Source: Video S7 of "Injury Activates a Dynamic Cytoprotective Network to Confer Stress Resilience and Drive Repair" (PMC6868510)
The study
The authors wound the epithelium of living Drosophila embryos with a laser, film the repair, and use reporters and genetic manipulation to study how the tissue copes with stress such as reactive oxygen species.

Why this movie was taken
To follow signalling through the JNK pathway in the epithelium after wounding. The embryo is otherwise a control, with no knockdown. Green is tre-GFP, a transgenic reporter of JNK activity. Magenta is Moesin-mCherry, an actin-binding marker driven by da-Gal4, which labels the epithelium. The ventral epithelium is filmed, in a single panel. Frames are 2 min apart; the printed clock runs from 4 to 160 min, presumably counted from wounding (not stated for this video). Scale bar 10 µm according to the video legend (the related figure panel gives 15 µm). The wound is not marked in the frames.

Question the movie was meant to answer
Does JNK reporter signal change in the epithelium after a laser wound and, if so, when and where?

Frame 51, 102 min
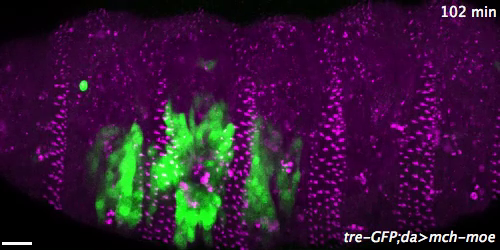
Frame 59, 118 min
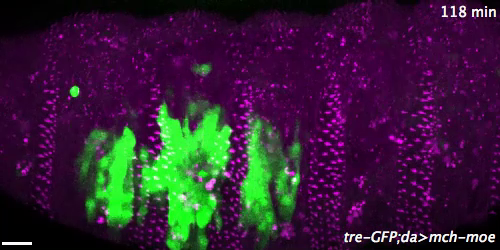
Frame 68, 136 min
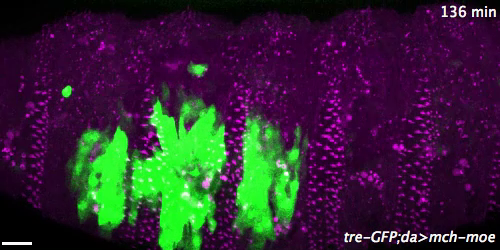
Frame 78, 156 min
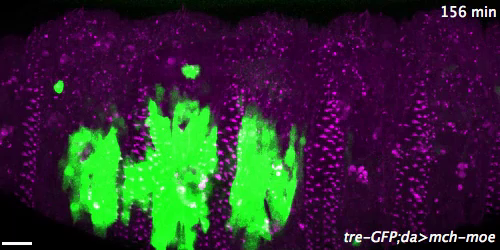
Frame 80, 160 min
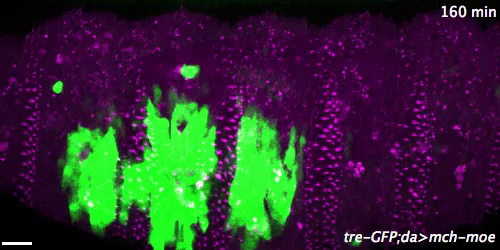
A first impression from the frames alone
JNK reporter in one belt stops at a right-angled edge, leaving dark belt cells against the brightest collar cells. Seen: a rectangular block of belt cells facing the middle of the wound becomes bright. It ends in a straight edge crossing the denticle rows, and this edge hardly moves from about 110 to 160 min. Belt cells just flankward stay dark although they abut the flank-end collar, which was the first and strongest responder. Established: JNK reporter around larval puncture wounds falls off roughly with distance. Inference: contact with, or closeness to, strongly responding cells is not enough to induce JNK output here. The block may be set by early strain on the long side of the oval wound, by contact with the original cut edge, or by a cell-autonomous threshold. Dark and bright parts share one belt, so denticle fate alone does not explain the edge.

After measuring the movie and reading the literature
Wound alarm lights only part of a belt
In one wounded fly embryo, a stripe of spiked skin cells switched on a stress reporter mostly where it had run alongside the hole, and stayed dark just past one end of the hole although cells on both sides glowed; the border was a steep, slowly advancing gradient and its cause was not tested.

What could not be tested comes first: there is no second tre-GFP movie, no strain measurement and no direct JNK staining. This is one belt beside one wound in one embryo, and the cause is untested.

After a laser wound, the JNK reporter lights tissue between denticle belts strongly and belts poorly. The exception the first reader noticed is real. In the belt anterior to the wound a block lights up while belt cells just flankward stay dark between two bright territories. At frame 48, before most clipping, block 198, dark belt 15, collar 228 and far interbelt band 140. Dark-zone denticles are sharp and neighbours are bright, so focus is not the cause. Farther flankward the far band is dark too, so the informative zone is short.

The edge was misdescribed. It is a slope 21-26 px wide, stepped by frames 70-80, and it advances 11-17 px relative to tissue after frame 55. Saturation makes a slowly moving gradient look like a wall.

Traced back to 4 min, 21 of 25 denticles beside the wound's long side were lit at frame 48, against 0 of 7 past its flank end. Reporter falls with original distance from the cut (rho -0.74). Contact is not required: 9 of 9 long-side denticles 12-20 px back were lit. The posterior belt, equally alongside the wound, has only 8 of 29 lit, mostly next to the cut.

Distance alone fails twice. Interbelt cells farther from the rim are brighter than dark belt cells (140 vs 15), and at matched distance block denticles exceed flankward ones (85 vs 18; n=18 and 6). Geometry alone also fails: toward the midline, belt denticles near the wound's other end are lit (171, n=3; 72, n=4), so the ends differ. Denticles are not independent, so p values overstate certainty.

My reading (about 50%, inferred) is a higher threshold or slower output in belt cells, exceeded where wound input is strongest. Strain, exposure time or hidden identity may contribute. That touching strong responders is not enough holds for this reporter within 160 min, but the slow advance leaves slow relay open.

Fig 6C pictures the pattern, apparently in the same embryo, while the text describes only an outward wave. Another control still (S4J'') has dark neighbouring belts but lit belt cells at the wound ends, and cannot confirm this edge. The nearest known result opened is the graded JNK reporter zone around larval wounds (PMC479041). What is left as new is the belt's steeper fall-off and the edge inside it, a modest addition.

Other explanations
1) Original contact with the cut edge, about 15% as sole rule. FOR: anterior belt, 8 of 8 denticles within 12 px lit (f55), 5 of 5 (f48). AGAINST: 9 of 9 at 12-20 px and 7 of 11 at 20-32 px are also lit in the long-side zone, so contact is not necessary. Posterior belt: forward tracks give only 5 of 13 lit within 12 px at f55 (8 of 13 at f70), back tracks 6 of 8 at f48; the two tracking directions disagree in size but both make contact insufficient.
2) Strain or longer exposure on the long side, about 20%. FOR: long-side effect at matched distance; cells anterior-posterior of wounds widen about twofold (PMC3994776). AGAINST: strain unmeasured; posterior belt's long side mostly dark (8 of 29 lit).
3) Hidden dorsoventral identity difference inside the belt, about 8%. FOR: the two wound ends are not symmetric. AGAINST: the edge advances with time.
4) Focus, curvature or clipping alone, about 3%: sharp denticles, bright neighbours, contrast already at f40. Clipping does exaggerate late crispness.
5) GFP maturation or absorption over belts, about 4%: argued against by the lit block in the same belt, not tested directly.

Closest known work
Nearest opened: PMC479041, JNK reporters around larval puncture wounds in graded, roughly symmetrical zones three to seven cells wide. Same: distance gradient. New here: in one embryo, a denticle belt falls off more steeply than adjacent interbelt cells and shows an inside-belt edge. PMC6868510 (source, opened): pattern pictured, only an outward wave described. PMC3248467 (opened): Duox, Flotillin-2, Src42A set the spread of embryonic wound reporters; imposed stripes of Src42A.CA block them autonomously; not natural belts, not JNK reporter. PMC3994776 (opened): direction-dependent cell deformation at wounds; no JNK pattern in passages read. PMC3629559 (abstract only): calcium wave through gap junctions.

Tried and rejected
Rejected: focus or curvature; saturation as sole cause (contrast at f40); a fixed tissue edge (advance 11-17 px); cut-edge contact as sole rule. Incomplete: distance alone; wound geometry alone (unequal ends; posterior belt 8 of 29). Weak methods: forward tracking of the posterior belt fails near the closing wound after about f48 (e.g. 238 to 24), so back tracks were used; a few of those end inside the wound at f1 and may inflate its near-edge counts. The f70 back tracks pile up at the image bottom and were not used for counts. Eight literature searches returned no report of belt-restricted JNK reporter response; only titles and openings were screened.

